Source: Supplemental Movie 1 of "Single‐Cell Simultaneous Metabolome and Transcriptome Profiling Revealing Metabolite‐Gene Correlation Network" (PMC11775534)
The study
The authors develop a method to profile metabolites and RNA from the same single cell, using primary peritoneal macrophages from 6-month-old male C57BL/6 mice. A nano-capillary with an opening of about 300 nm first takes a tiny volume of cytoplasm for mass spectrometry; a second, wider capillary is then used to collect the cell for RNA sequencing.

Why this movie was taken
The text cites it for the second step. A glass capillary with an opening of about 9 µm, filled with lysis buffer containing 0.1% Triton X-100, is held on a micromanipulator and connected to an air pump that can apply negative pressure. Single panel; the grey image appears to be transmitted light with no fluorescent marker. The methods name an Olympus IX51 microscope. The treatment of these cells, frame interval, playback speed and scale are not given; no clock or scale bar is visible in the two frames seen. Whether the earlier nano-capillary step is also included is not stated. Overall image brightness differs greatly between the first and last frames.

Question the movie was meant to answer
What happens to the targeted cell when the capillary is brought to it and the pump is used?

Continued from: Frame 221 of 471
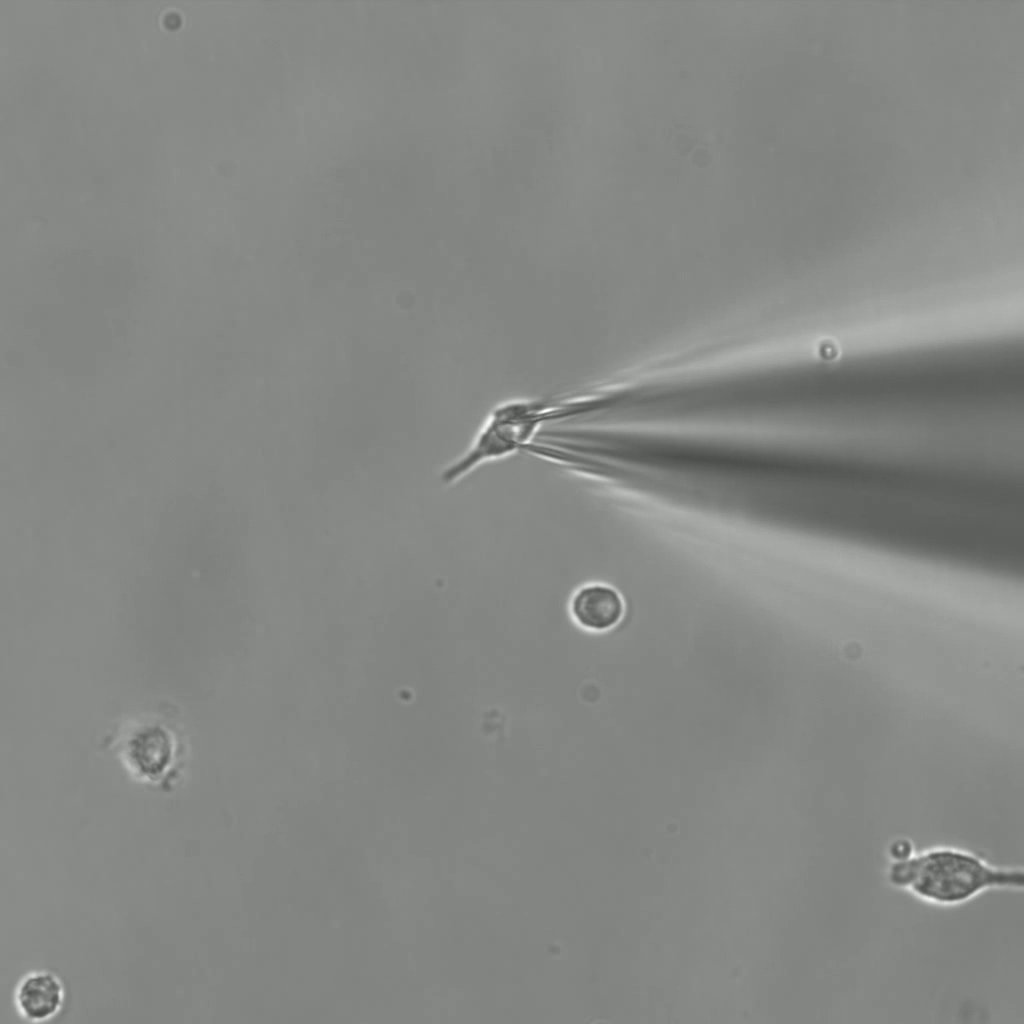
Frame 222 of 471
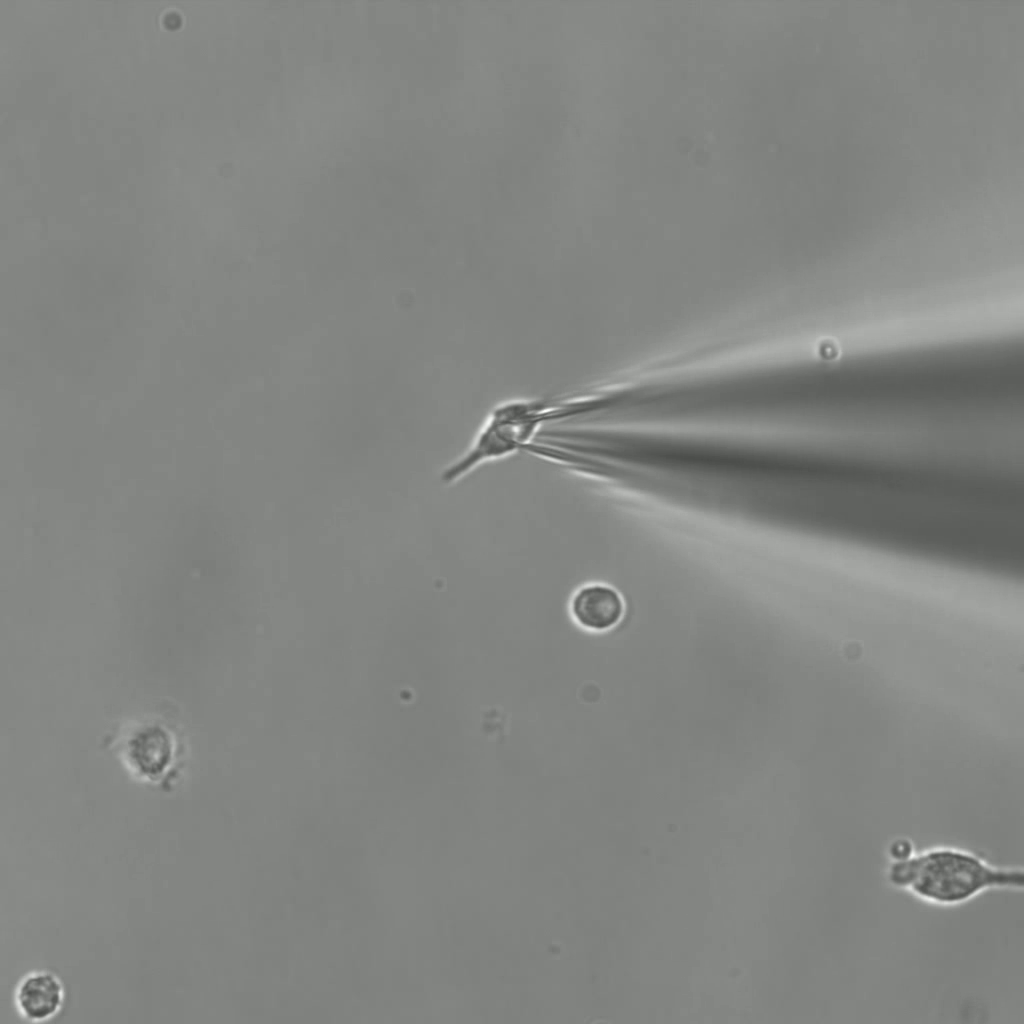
The targeted macrophage did not visibly change over this single frame step: its far process, body outline and exposed granular interior keep their places beneath the capillary mouth, so adhesions and cortex still hold it outside the glass. The bright patch with dark edges under the rim also persists unchanged. It is therefore not a momentary flicker, but a steady pattern fits a held dent in the cortex and refraction by the stationary glass equally well.

No part of the cell moves into the opening, and its border stays sharp, which rules out abrupt capture, rupture or gross Triton lysis at this moment. The rounded neighbour, probably weakly attached, and the small round body over the shaft stay put too, giving no sign of strong flow. Weak suction, slow cortical creep or a small membrane leak at the covered end would not show in one step.

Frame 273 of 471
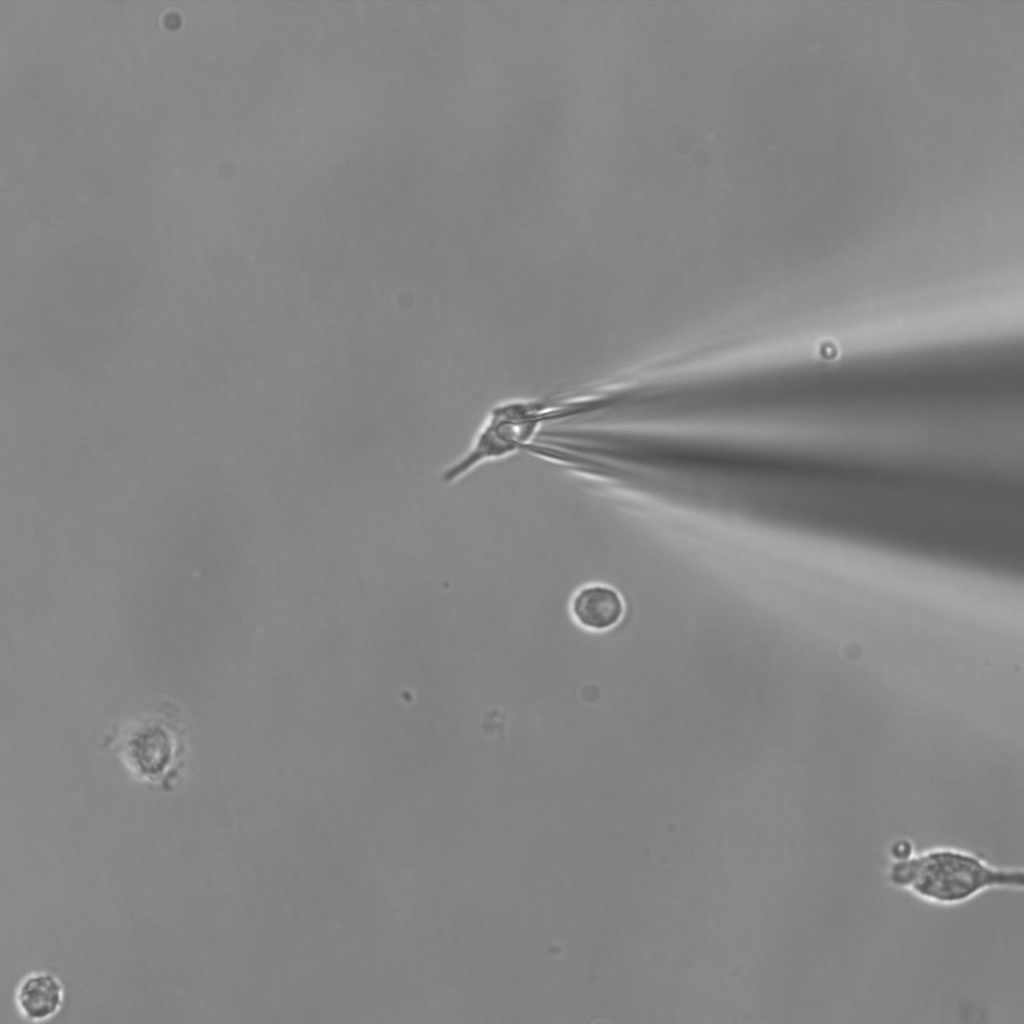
The targeted macrophage is still anchored and outside the glass, but its covered near end is probably in closer contact with the capillary rim. Beneath the mouth, the broad bright patch condenses into a compact spot within a rounded, dark-edged outline, mostly early in the interval, and then holds nearly steady. The rim may have settled slightly further and pressed on the cortex, or a little membrane may have bulged into the opening. Refraction through a slightly shifted tip would look similar, so neither is proven.

Both loose specks, which had crept toward the mouth until the rim came down, now stay where they are throughout. This strengthens the idea that the cell plugs the opening, so that any suction would act on its cortex and adhesions instead of drawing in medium; suction switched off remains possible. The far process neither shortens nor slips, and the exposed body keeps its width, granules and sharp border. If the mouth is sealed under suction, the macrophage is resisting it. Gross Triton lysis remains unlikely even with the buffer-filled mouth held here. The cell looks positioned for aspiration, without visible uptake.

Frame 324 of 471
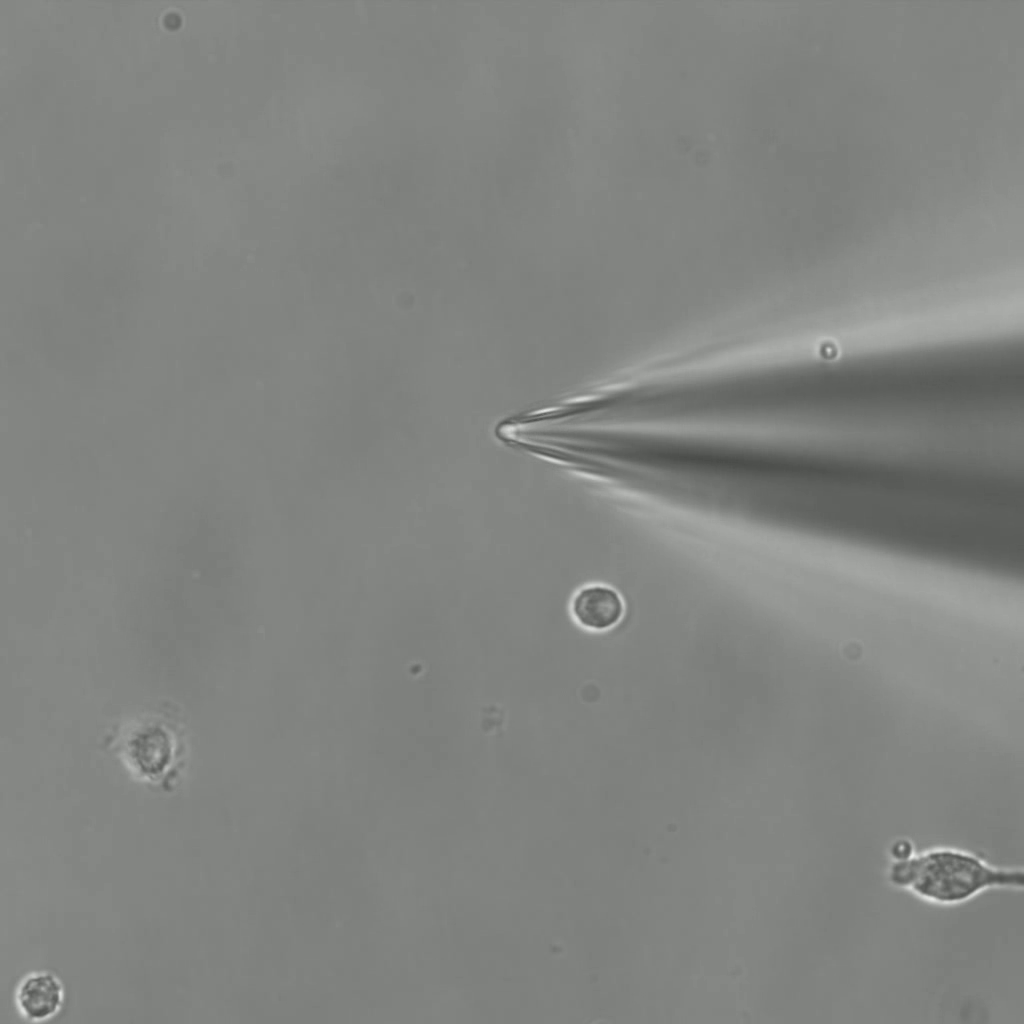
The targeted macrophage has now been captured: suction overcomes its adhesion and draws the whole visible cell into the capillary. After a quiet first half, the body begins to shift and bulge into the mouth while the tip of the far process still holds for a few frames. That tip then slips and is reeled in within about six frames. Granular material lies squeezed along the lumen with a thin strand ahead of it, perhaps a process or drawn-out membrane. A dark lump at the rim, probably the part of the body pressed against the outside of the glass, is the last to pass. About fifteen frames after the first movement, the tip looks empty. The glass stays still, so pressure rather than a mechanical pull moved the cell.

The loose specks support inflow and a plug. The nearer one starts toward the mouth as the cell slips inside, and the farther one follows as the tip clears. The cortex probably yielded at the covered end first, passing tension to the remaining adhesions until they peeled off. No fragment is visible on the substrate, although thin remnants could be missed. The cell has probably travelled up the shaft or begun dissolving in Triton; the frames cannot distinguish these. The rounded neighbour stays put, so capture is selective.

A similar outline and bright spot appear in the empty tip, so glass optics explain much of the earlier pattern. The spot vanished as the cell moved and returned slightly displaced, however, so the pressed cell may have contributed.

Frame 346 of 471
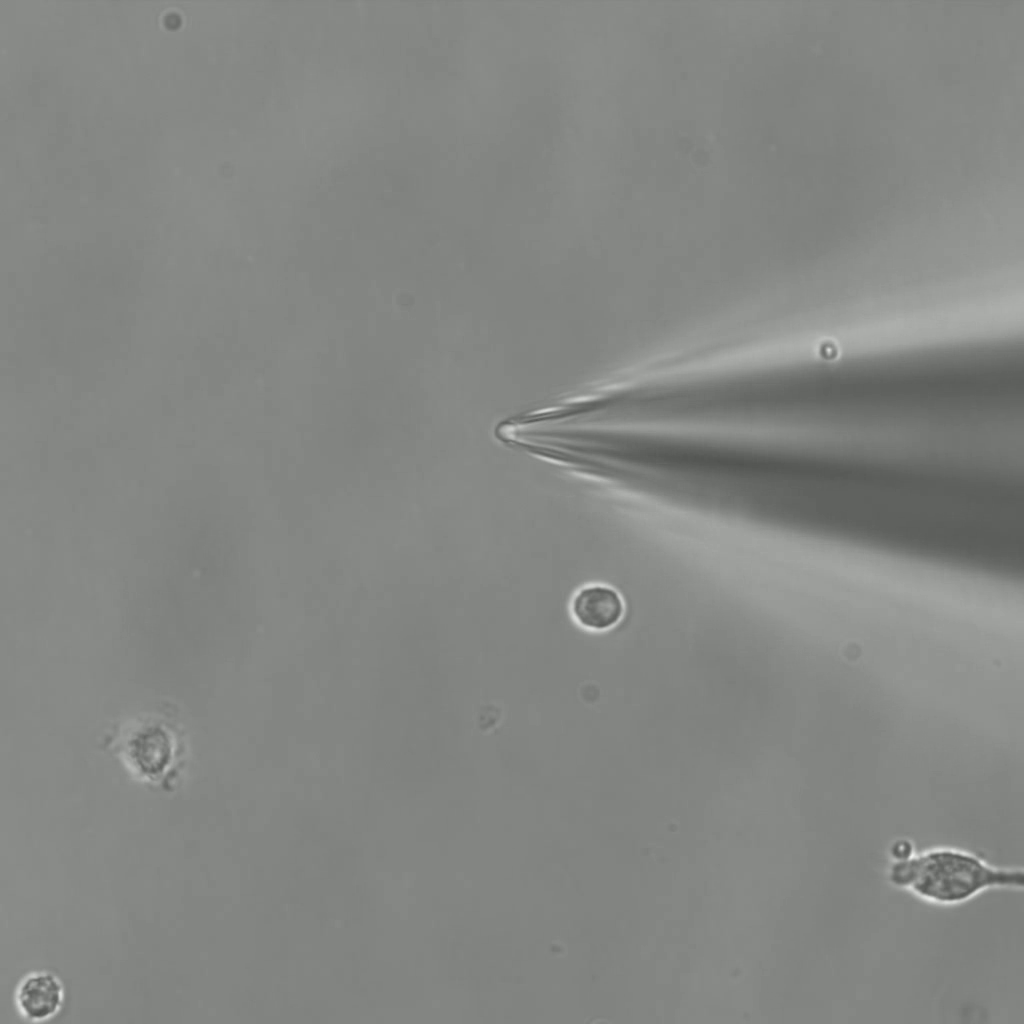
The captured macrophage stays inside the capillary, or is already dissolving there, and suction is still acting after its uptake. Nothing comes back out of the mouth, and no cell body reattaches to or remains visible on the vacated substrate. A small dark particle in the medium heads for the mouth, speeds up as it nears and stretches into a motion streak pointing at the opening before it disappears. It was probably drawn in, though the final entry is too fast to see. Allowing for distance, it moves roughly ten times faster than when it crept along before the mouth met the cell. If the frame interval is constant, suction is therefore stronger than before contact, so a pressure increase probably contributed to the capture.

The inflow does not dislodge other cells. The rounded neighbour lies about as far from the mouth as the moving particle gets, yet does not shift, so it is probably attached and not merely resting, although flow close to the substrate is slower. The spread and elongated cells keep their outlines, with no sign that leaked Triton is lysing them. A nearby particle pair only turns slightly, and is perhaps tethered.

No recognisable cell lies in the visible lumen, so whether the macrophage is intact farther up the dark shaft or already lysed, with its RNA released, remains unresolved.

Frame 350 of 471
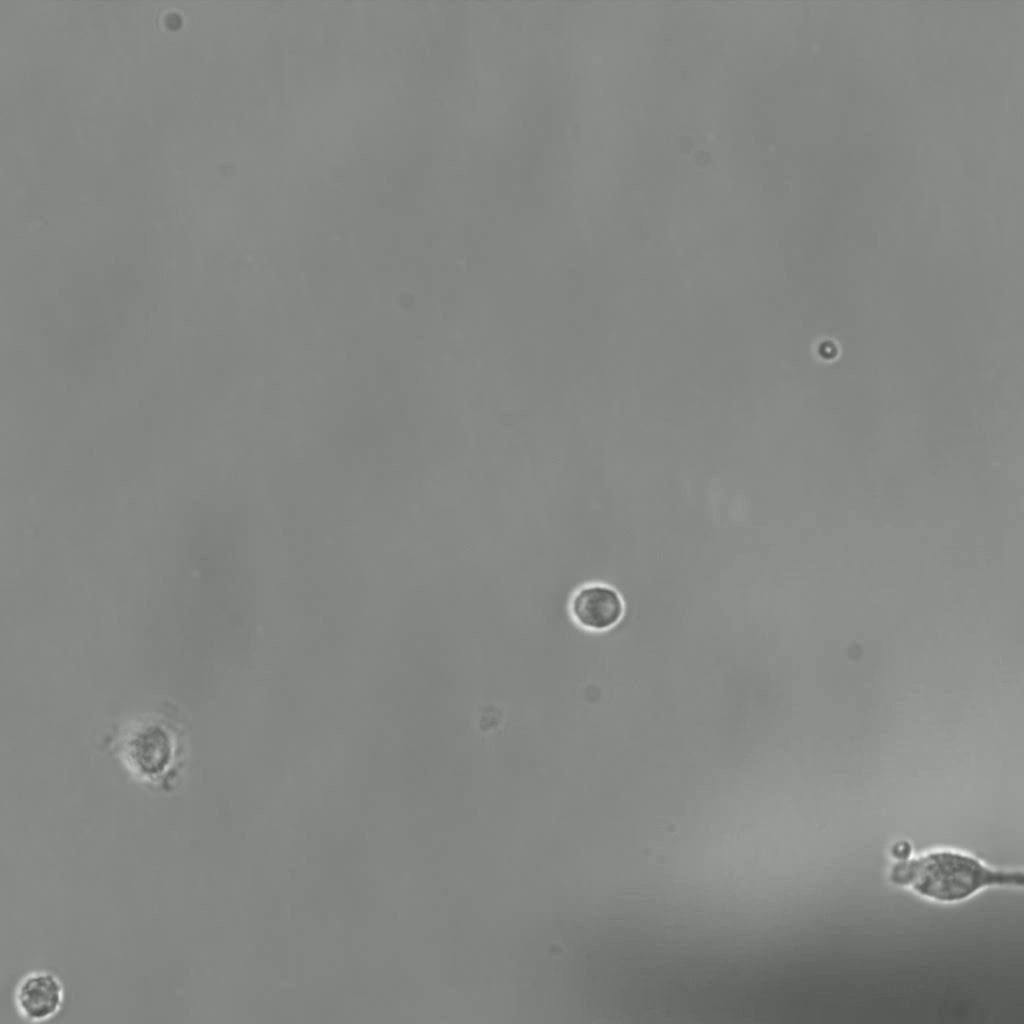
The captured macrophage has probably been carried off with the capillary, because none of it is left behind as the glass withdraws. The tip loses focus within one frame step while the neighbours stay sharp, so it is lifting above the cell layer; it then sweeps sideways over them and is almost out of view. The vacated substrate is now unobstructed and shows no body, process or tethered strand, which supports detachment of the whole cell. Membrane remnants and adhesion proteins left on the surface could still be too thin to see, and the frames cannot tell whether the cell inside is intact or already lysed.

The rounded neighbour and the elongated cell, with its bleb-like body, keep their places and outlines as the shaft passes above them, so neither contact nor flow is strong enough to dislodge them, and no Triton-like lysis follows. The small round body seen over the shaft also stays put, so it was not attached to the glass or part of the collected cell.

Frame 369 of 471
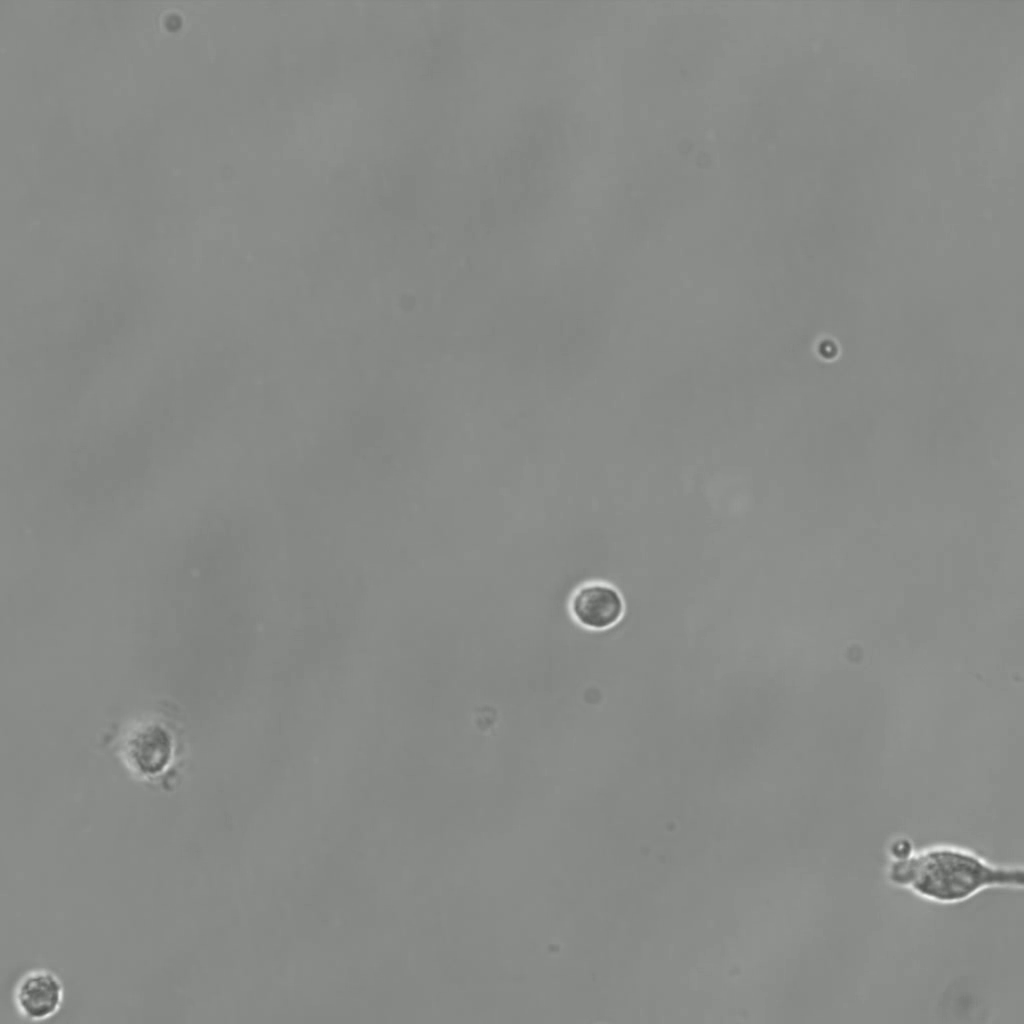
The remaining macrophages show no visible delayed injury now that the capillary has gone. It leaves view within the first few frames, and no cell comes back or reattaches, which supports removal of the target as a whole.

The rounded neighbour keeps its bright edge and place, the spread cell keeps its ruffled margin, and the elongated cell keeps its granules, process and bleb-like body. Permeabilised cells usually swell or lose contrast, so little Triton X-100 probably reached them, or it was quickly diluted. Small leaks or stress signalling would not show here.

A very faint pale patch lingers in the open area beyond the rounded neighbour. It lies under where the capillary shaft had been, about four cell widths from the place where the target was attached, so it is not a membrane or adhesion footprint of that cell. Its weak, changing pattern fits an optical blemish or video compression better. The loose particle pair shifts only slightly, consistent with Brownian motion or slow drift rather than suction. RNA recovery from the collected cell cannot be judged from these frames.

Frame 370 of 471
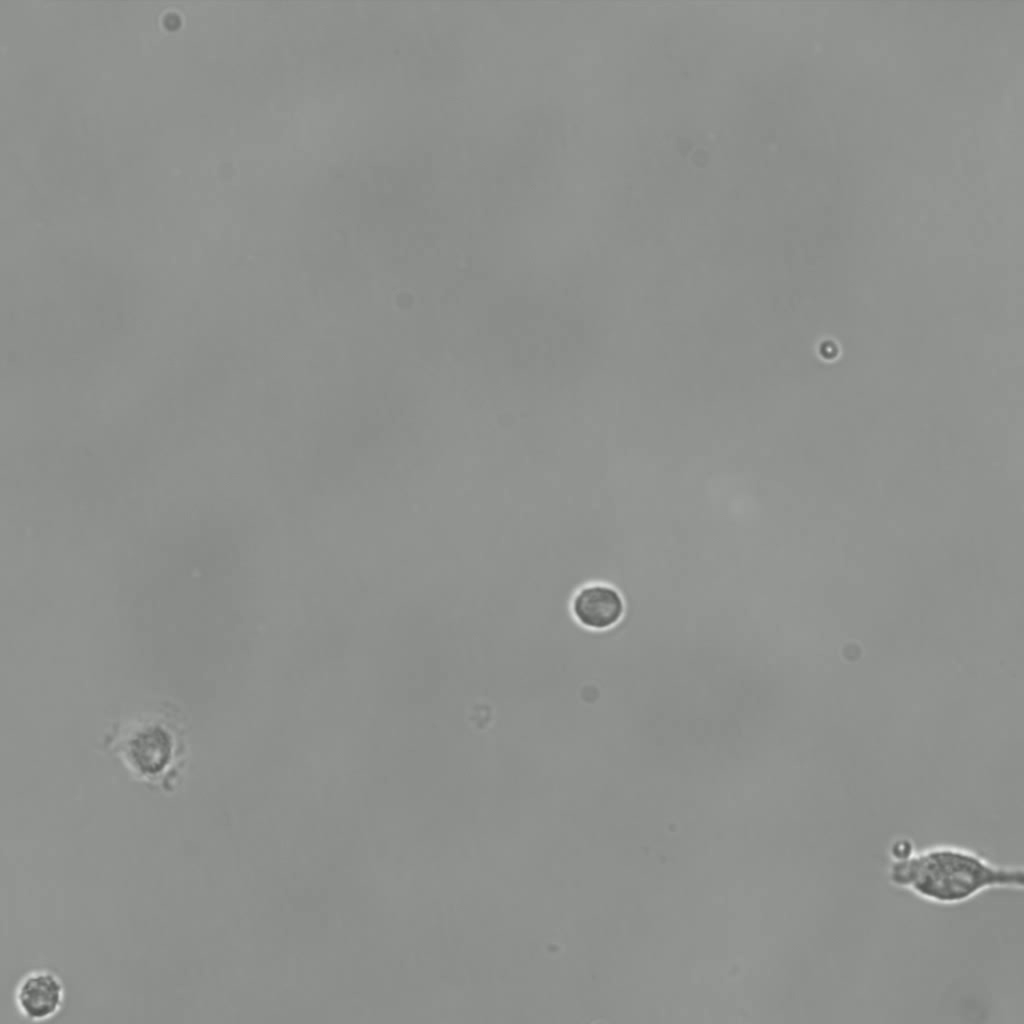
The remaining macrophages did not visibly detach, swell or lyse over this frame step. The rounded neighbour, the spread cell and the elongated cell with its bleb-like body all keep their places and outlines. Their bright edges all soften together and the rounded cell's interior looks smoother, while the whole field brightens more in this one step than in any earlier one. A change shared by every cell and by empty medium points to illumination, focus or an edit in the video, and not to organelle movement or loss of contents in one cell.

The faint pale patch also changes its pattern slightly. It lies well away from where the target was attached, so it bears little on whether any of that cell was left behind. One step is also too short to reveal slow spreading, migration or gradual Triton damage.

